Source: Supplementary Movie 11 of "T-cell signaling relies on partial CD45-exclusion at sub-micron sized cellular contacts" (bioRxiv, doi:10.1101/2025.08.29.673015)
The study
The authors film human primary CD8+ T cells meeting live tumour cells (U-2 OS osteosarcoma monolayers) to study the contacts they form and early T-cell receptor (TCR) signalling there.

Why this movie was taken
To compare contact and signalling markers in one T cell. The U-2 OS cells carry CD58-HaloTag (JF549) in place of their own CD58, the adhesion protein ICAM-1, and a TCR ligand (the bispecific ImmTAC N-Med, about 60 per µm²). CD58 binds CD2 on T cells; local CD58 accumulation is used as the marker of close contacts. The T cell expresses ZAP70-HaloTag (JF646); ZAP70 is a cytosolic kinase that can bind phosphorylated TCR. Spinning-disk confocal; the matching figure panels are maximum-intensity projections of a focal stack. Panels: left CD58 (grey), middle ZAP70 (grey), right overlay (CD58 cyan, ZAP70 red; strong overlap looks white). Clock 00:00 to 05:00, apparently min:s. Scale bar 5 µm.

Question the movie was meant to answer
How are ZAP70 in the T cell and CD58 on the target cell distributed over time, and how do the two relate in place and timing?

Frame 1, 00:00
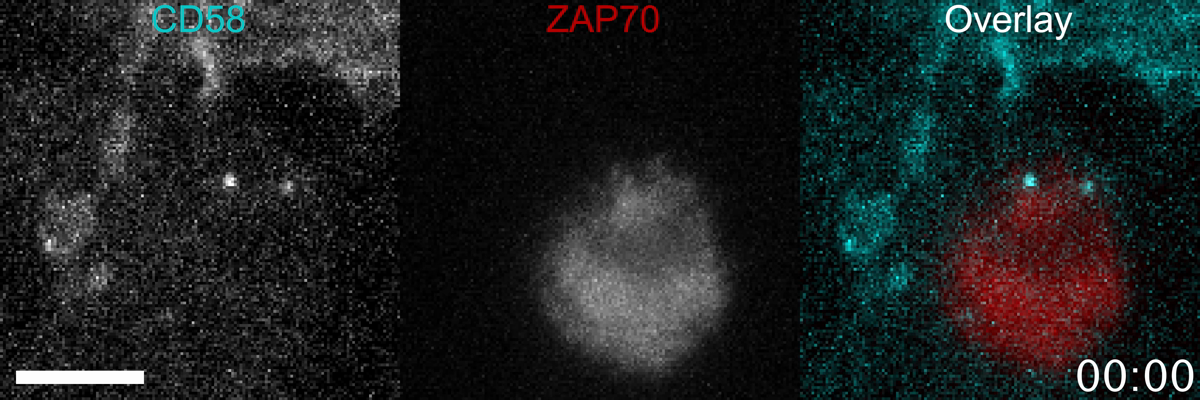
A CD8+ T cell is probing a U-2 OS tumour cell that displays ICAM-1, CD58 and a TCR ligand. CD2 on the T cell binds CD58, and the short span of this pair holds the two membranes close enough for the similarly short TCR to reach its ligand. CD58 diffuses in the tumour membrane and is trapped where CD2 engages it, so local accumulation marks a close contact. In the established pathway, ligand-bound TCR is phosphorylated by Lck on its ITAMs, and ZAP70 docks there from the cytosol through its tandem SH2 domains. A ZAP70 spot at the membrane would therefore report TCR triggering, and the movie asks whether such spots arise at CD58 contacts, and how soon.

At 00:00 the T cell seems to have only just touched its target. Two small CD58 puncta lie at one edge of the roughly 7 µm, rounded cell, where its outline is ragged with short, ZAP70-filled protrusions, probably microvilli or ruffles making first contact. ZAP70 is still largely cytosolic, dimmer over what is probably the nucleus, and shows no clear enrichment at either punctum. CD58 away from the T cell probably follows tumour-cell edges and folds, so it does not indicate contact.

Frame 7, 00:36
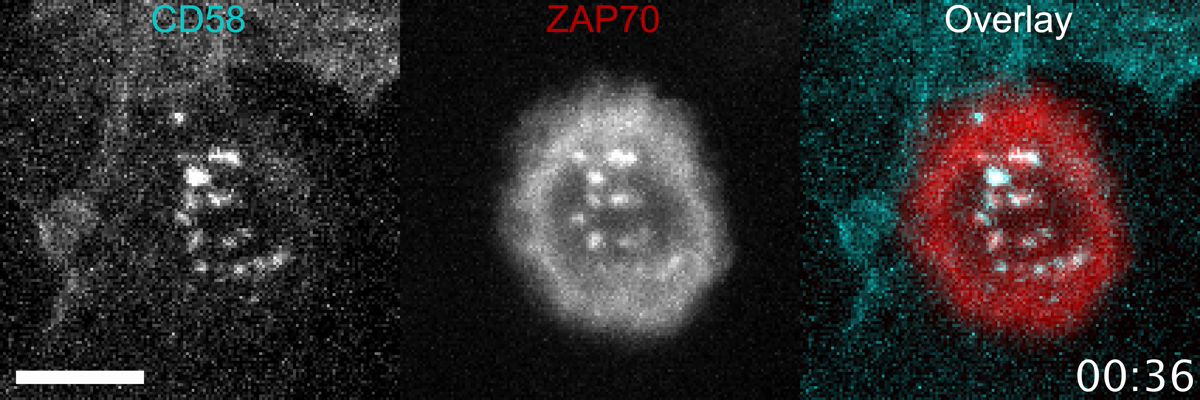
The T cell has committed to the target, and TCR triggering now appears to follow close-contact formation. By 00:12 it pushed a blunt, ZAP70-filled protrusion out beside the first contacts, with clustered CD58 near its tip. By 00:24 this had broadened into a lamella. By 00:36 the rounded body had moved up over the contacts, its rear edge advancing about 1.6 µm in 12 s, and the cell had spread to about 9–10 µm, probably by actin-driven protrusion.

CD58 puncta multiplied to about a dozen by 00:24, presumably as CD2 trapped more ligand at separate contacts. ZAP70 was then mostly diffuse, with a brighter patch near the leading contacts and only a weak local excess at about half of the puncta. By 00:36 discrete ZAP70 spots match many CD58 puncta, consistent with docking on phosphorylated ITAMs. Much of the lower row carries weaker ZAP70 and a new outlying CD58 punctum almost none, so strong recruitment seems to lag contact by roughly 10 s or more.

The broad peripheral ZAP70 ring is probably cytoplasm around the nucleus. Cytoplasm-filled protrusions could contribute to the spots, but their brightness over the dim nuclear region favours recruitment.

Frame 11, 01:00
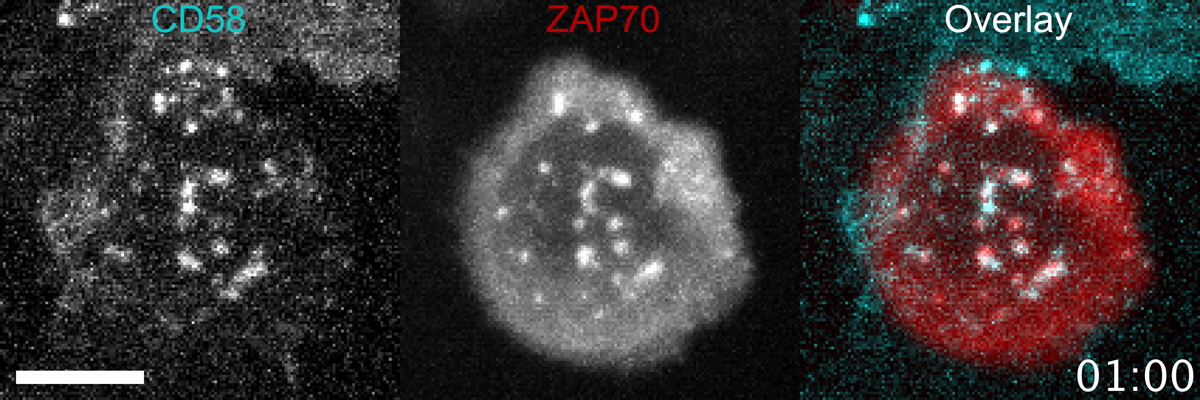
The T cell is extending its contact while TCR triggering catches up at older sites and starts at new ones. It has spread to roughly 11–12 µm, pushing out a leading lobe that made fresh CD58 contacts by 00:48. ZAP70 was then only modestly enriched in the lobe. By 01:00 it forms bright spots at several of these contacts, while CD58 puncta at the very tip remain ZAP70-poor. Much of the lower row, which had weak ZAP70 at 00:36, gained spots by 00:48 and is now a strong streak. In both sequences recruitment lags contact by about one or two 12-s frames. In primary human T cells on stimulatory coverslips, ZAP70 likewise joined TCR clusters about 17 s after they formed (PMC6336795).

Older central contacts persist and some appear to merge, arguing against brief touches. New ZAP70 spots toward one flank sit on CD58 puncta less intense than the brightest contacts, yet their ZAP70 is as strong, so the two signals do not scale; perhaps fewer CD2–CD58 bonds suffice there. The diffuse ZAP70-rich bulge on the opposite shoulder is probably thick cytoplasm in a ruffle, not triggering.

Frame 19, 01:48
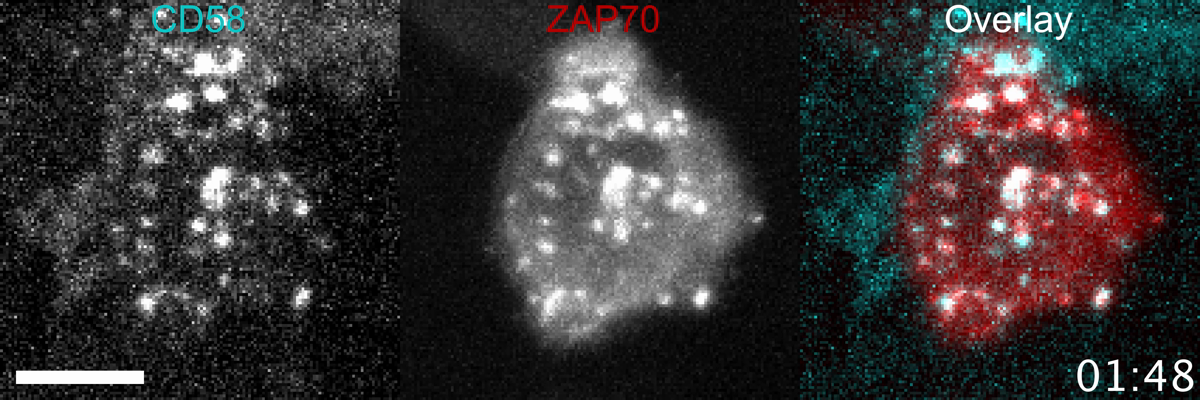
The T cell is consolidating its signalling contacts rather than simply adding new ones. Separate central CD58 contacts drew together from 01:12 and by 01:48 form one dense patch, about 1 µm wide, with ZAP70 concentrated throughout. Actin flow and CD2–CD58 crowding probably gather them, while sustained ITAM phosphorylation would keep ZAP70 docked.

Behind the leading lobe, ZAP70 spots grew into a bright band matching CD58. On the shoulder that held diffuse ZAP70, discrete paired spots replaced the bulge, supporting its reading as cytoplasm. At the rear, a CD58 arc with little ZAP70 at 01:12 has gained clear spots.

My earlier one-to-two-frame lag is not universal. Most contacts appearing since 01:12 already carry ZAP70 in the frame where their CD58 first shows, perhaps because the cell is now primed, though 12-s sampling could hide a short delay. Conversely, the lobe's large CD58 patch has persisted since 01:24 with only modest ZAP70. That lobe has spread over tumour membrane that looked CD58-brighter before the T cell reached it, so its CD58 may overstate contact; scarce local ligand is another possibility.

The cell has also narrowed and tapered, its footprint falling by about an eighth since 01:12; its rear margin curves inward toward a corner contact rich in both markers, probably an adhesive anchor.

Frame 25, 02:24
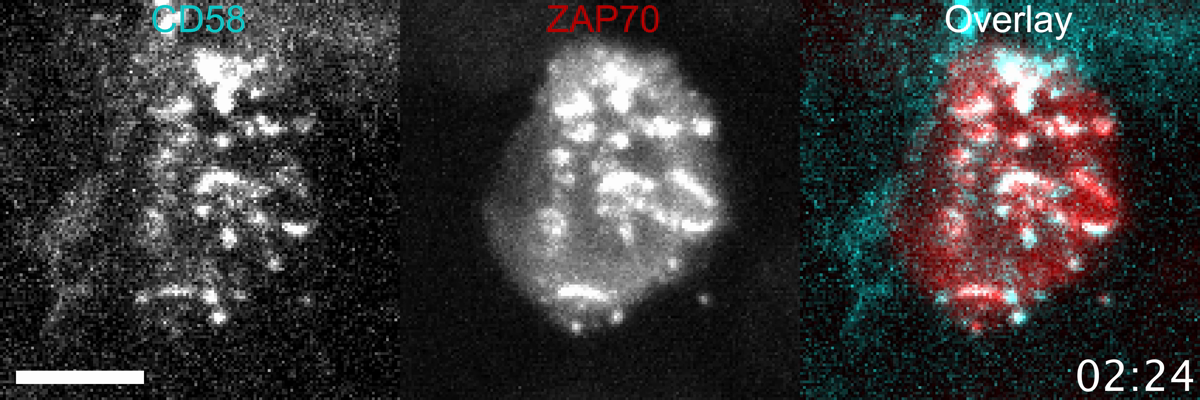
The T cell is reshaping its signalling contacts from spots into elongated, linked structures while letting go of part of its edge. The dense central patch was still compact at 02:00, then opened into a wider arc with trailing spots, ZAP70 and CD58 changing together. At the rear, the contact arc flattened into a bright bar rich in both markers. Actin flow probably aligns and fuses neighbouring contacts, while CD2–CD58 bonds hold the membranes close and TCR stays phosphorylated.

On the shoulder, ZAP70 spots joined into a hairpin by 02:24. CD58 is strong at its outer lower end but weak along the upper limb, again showing that the signals do not scale, though a membrane fold could add ZAP70 there.

The leading lobe's CD58 patch has enlarged, and its inner part now carries bright ZAP70; the tip remains ZAP70-poor.

The rear-corner contact was not a lasting anchor: the cell body withdrew by 02:00, leaving a double-positive spot, probably on a thin tether. By 02:12 this spot had dimmed in both markers, and a second double-positive spot lay about 1 µm nearer the body, probably part of the same contact being reeled in; by 02:24 it seems to have rejoined the margin while the outer remnant dimmed further.

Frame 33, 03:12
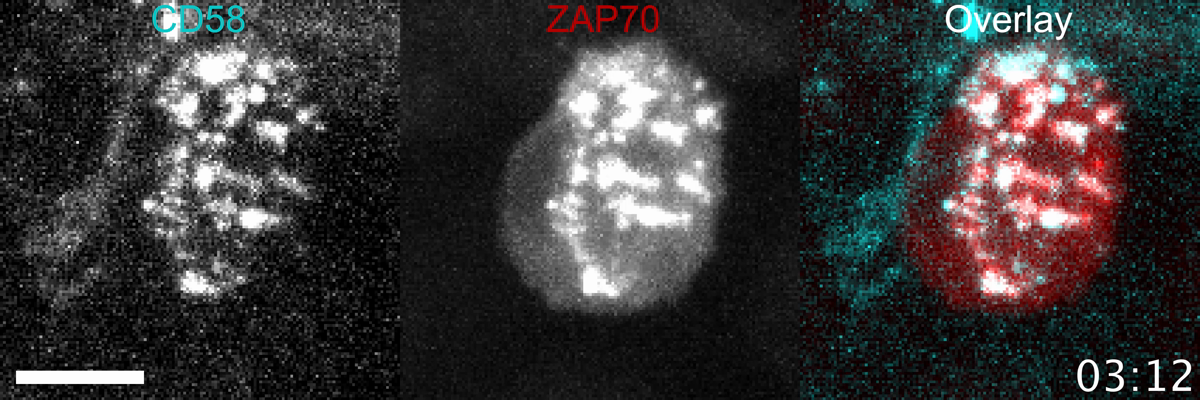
The T cell is keeping its signalling contacts while remodelling them and tidying its edge. On the shoulder, the hairpin lost its curved outer end as the margin pulled in around 02:36–02:48, leaving two bars running inward. The lower bar has since thickened and linked to inner spots. Both carry CD58 and ZAP70, so I now favour real close contact over a mere membrane fold for the hairpin's upper limb. Inward actin flow probably aligns them, while persistent ZAP70 suggests ITAM phosphorylation continues or is renewed.

The rear bar condensed into a compact double-positive patch, largely by 02:48. On the opposite flank, a roughly 1.4 µm contact became ring-like in both markers at 02:48, then broke up; its dim centre may be a spot where the membranes separate.

A short-lived pointed protrusion on the upper shoulder carried both markers at its tip; as the margin withdrew, a bright double-positive spot stood outside it at 03:00, so even this fine process probably made a close contact. The old rear remnant did not simply fade in place: it moved about 1 µm toward the body between 02:24 and 02:48 as it dimmed, favouring a retracting tether over shed membrane. The leading tip remains CD58-rich but ZAP70-poor.

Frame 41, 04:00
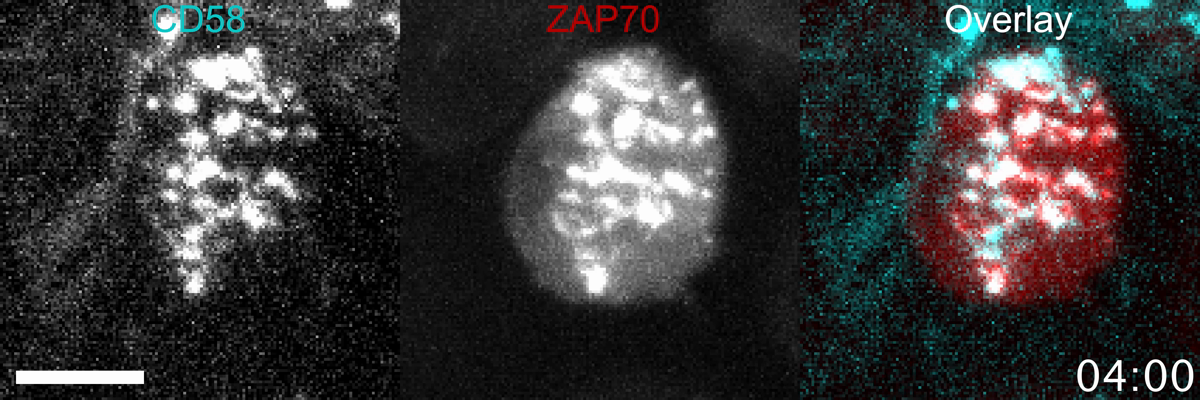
The T cell is turning over contacts within a nearly steady footprint, about 9 by 10.5 µm, after contracting by about a third from its 01:12 maximum; its tapered front rounds out. Behind the leading patch, neighbouring spots joined into a diagonal streak by 03:24, then broke up by 03:36, leaving mainly a compact contact by 04:00; ZAP70 and CD58 largely changed together. On the shoulder, the lower bar lost its outer end and became part of a linked network around a small dim gap. On the opposite flank, the broken ring reopened by 03:48 into a ZAP70 arc with only weak CD58 along parts of it. Actin flow probably drags these contacts together and apart while triggering continues in most.

Toward the rear, the markers change at different rates. A chain of CD58 puncta between the compact rear patch and the centre has roughly doubled in intensity since 03:12, while the ZAP70 line there weakened only modestly after 03:36 and still stands above the surrounding cytoplasm. Parts therefore look CD58-dominated mainly because CD58 accumulated without matching ZAP70, perhaps because TCR ligand or phosphorylated ITAMs were limiting. The leading tip still holds abundant CD58 with modest ZAP70.

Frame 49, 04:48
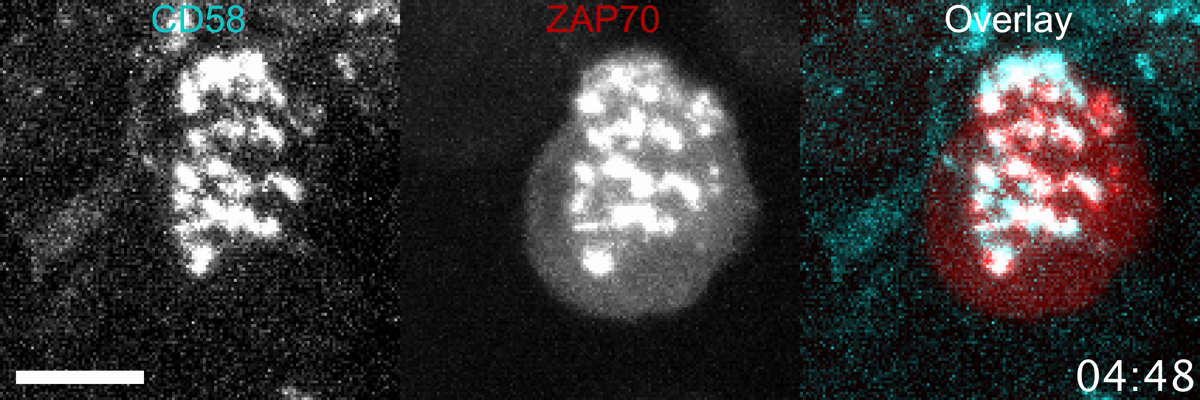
The T cell is compacting its signalling contacts into a denser array, and its body then rounds up and bulges rearward. The rear patch moved about 0.7 µm toward the centre, mostly between 04:00 and 04:36, as the CD58 puncta ahead of it were absorbed into a transverse row. Only as the patch slowed, from 04:36 to 04:48, did the rear and side margins shift outward by about 0.5 µm. Contacts and cell body thus moved in opposite directions, largely one after the other. Centripetal actin flow probably draws CD2–CD58 clusters together; the bulge may follow as cortex freed from the contact rounds up. ZAP70 remains bright in the rear patch and central rows, so triggering probably continues through this rearrangement.

At the front, the T cell pushed out a ragged lobe at 04:12, and neighbouring CD58 contacts merged into an arch by 04:36. ZAP70 spots now occupy parts of it, but the outer rim remains CD58-dominated, as do puncta just inside one flank, where a column of ZAP70 spots has formed since 04:24. On the opposite shoulder, some ZAP70 has weak CD58, perhaps as a thick ruffle, while other spots there coincide with CD58 puncta. Across the array, the markers therefore share most sites but not a fixed ratio.

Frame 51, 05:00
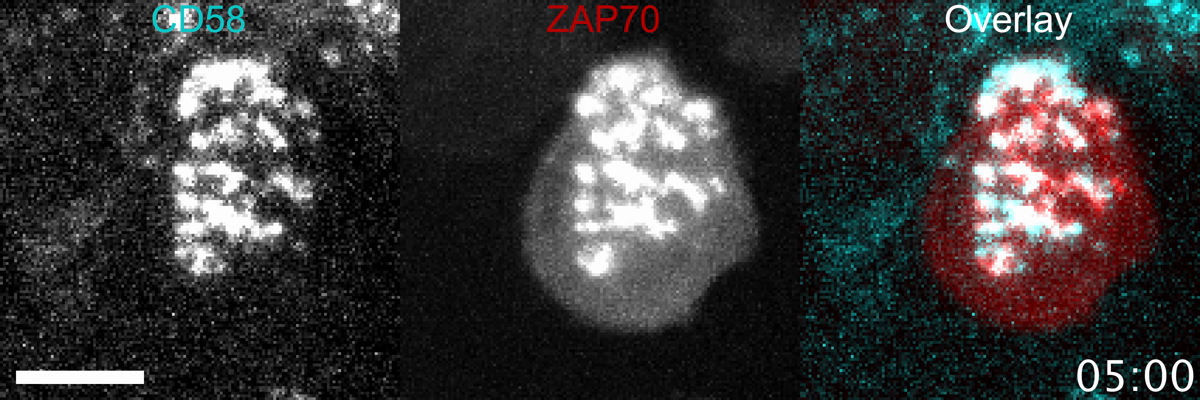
The T cell ends the movie still signalling through many separate close contacts, with no single fused central cluster. The transverse rows mostly hold their places, as does the flank column of ZAP70 spots, but individual contacts keep changing. Just inside that column, a CD58 punctum that was ZAP70-poor at 04:48 has gained a ZAP70 spot, consistent with ITAM phosphorylation following an existing contact. The rear patch loosens into dimmer CD58 puncta while its ZAP70 stays bright, so local CD58 density and kinase docking need not change together.

On the opposite shoulder, a compact ZAP70 spot now coincides with a distinct CD58 punctum, which favours a small contact over the thick ruffle I suggested. The frontal CD58 arch persists with a ZAP70-poor outer rim. The rear body bulges about 0.4 µm further and one side indents, probably cortical reshaping, while the contact array stays put.

Over five minutes, ZAP70 clusters arose mainly at CD58 contacts and rarely ahead of them. Recruitment usually trailed the earliest contacts by a frame or more, but at later ones both markers often appeared within the same 12-s step, with variable intensity.

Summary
The T cell uses CD2–CD58 binding to create many small close contacts where its TCR can meet ligand. Known biology then has Lck phosphorylate TCR ITAMs, which draw ZAP70 from the cytosol. At 00:00 two CD58 puncta lie at the cell's ragged edge while ZAP70 is still diffuse. By 00:36 the body has moved over the contacts and spread, and ZAP70 spots match many CD58 puncta. The footprint peaks at about 110 µm² (11–12 µm across) near 01:00–01:12, with ZAP70 recruited at central contacts and in a new leading lobe. From about 01:12 the cell contracts, to about 73 µm² by 03:48, while contacts gather, enlarge and reshape: central spots become a patch, then arcs and bars by 02:24, and the rear edge withdraws. By 04:00 contacts form linked networks. By 05:00 they are a dense array of rows offset toward the front, with the rear body bulging behind. Actin flow probably drives this remodelling. Persistent ZAP70 suggests continuing ITAM phosphorylation, without one fused central cluster.

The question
The movie answers this partly: clearly for place, less so for timing. ZAP70 goes from diffuse (00:00) to clusters mostly at CD58 contacts (00:36, 01:00), and the two remodel together (02:24, 04:00, 05:00). ZAP70 seldom precedes CD58. At contacts formed by 01:00, about a third showed ZAP70 in their first frame and most others gained it one or two 12-s frames later; from 01:12 more than half showed both markers in the same frame. ZAP70 joined TCR clusters about 17 s after they formed in primary human T cells on coverslips (PMC6336795), so such delays are plausible. The signals do not scale: the front rim is CD58-rich but ZAP70-poor, some shoulder ZAP70 has weak CD58, and the rear chain doubled its CD58 between 03:12 and 04:00 without matching ZAP70. One cell, 12-s sampling, projection and saturated display limit precise lags or ratios, and ZAP70 reports ITAM phosphorylation only indirectly.

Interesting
First, the leading rim holds abundant CD58 with little ZAP70 from 01:12 to 05:00. Part of the reason may be the target: this membrane looked CD58-brighter before the T cell arrived. It could also be ligand-poor contact; in another cell of this study with labelled ligand (Supplementary Movie 10), ligand concentrates centrally and the outer CD58 contacts hold less. A CD2-rich "corolla" is a weaker match, since that zone is reported to amplify signalling (PMC8218816). I am confident of the pattern, not its cause. Imaging CD2, TCR and ligand together on evenly CD58-expressing targets would separate these.

Second, the rear contact moved about 0.7 µm toward the centre (04:00–04:36), and then the rear body bulged about 0.8 µm the other way (04:36–05:00) while the array stayed put. The contact array may be driven by local actin flow, partly uncoupled from body shape. Moderately sure; imaging F-actin and inhibiting Arp2/3 or myosin II would test it.

Third, the retreating rear left a double-positive spot outside the margin (02:00). Part of it seems to have been pulled back first; the rest moved about 1 µm toward the body between 02:24 and 02:48 as it dimmed. This favours a retracting tether over membrane shed onto the tumour cell. Moderately sure; a T-cell membrane dye with faster three-dimensional imaging would show whether it stays connected.

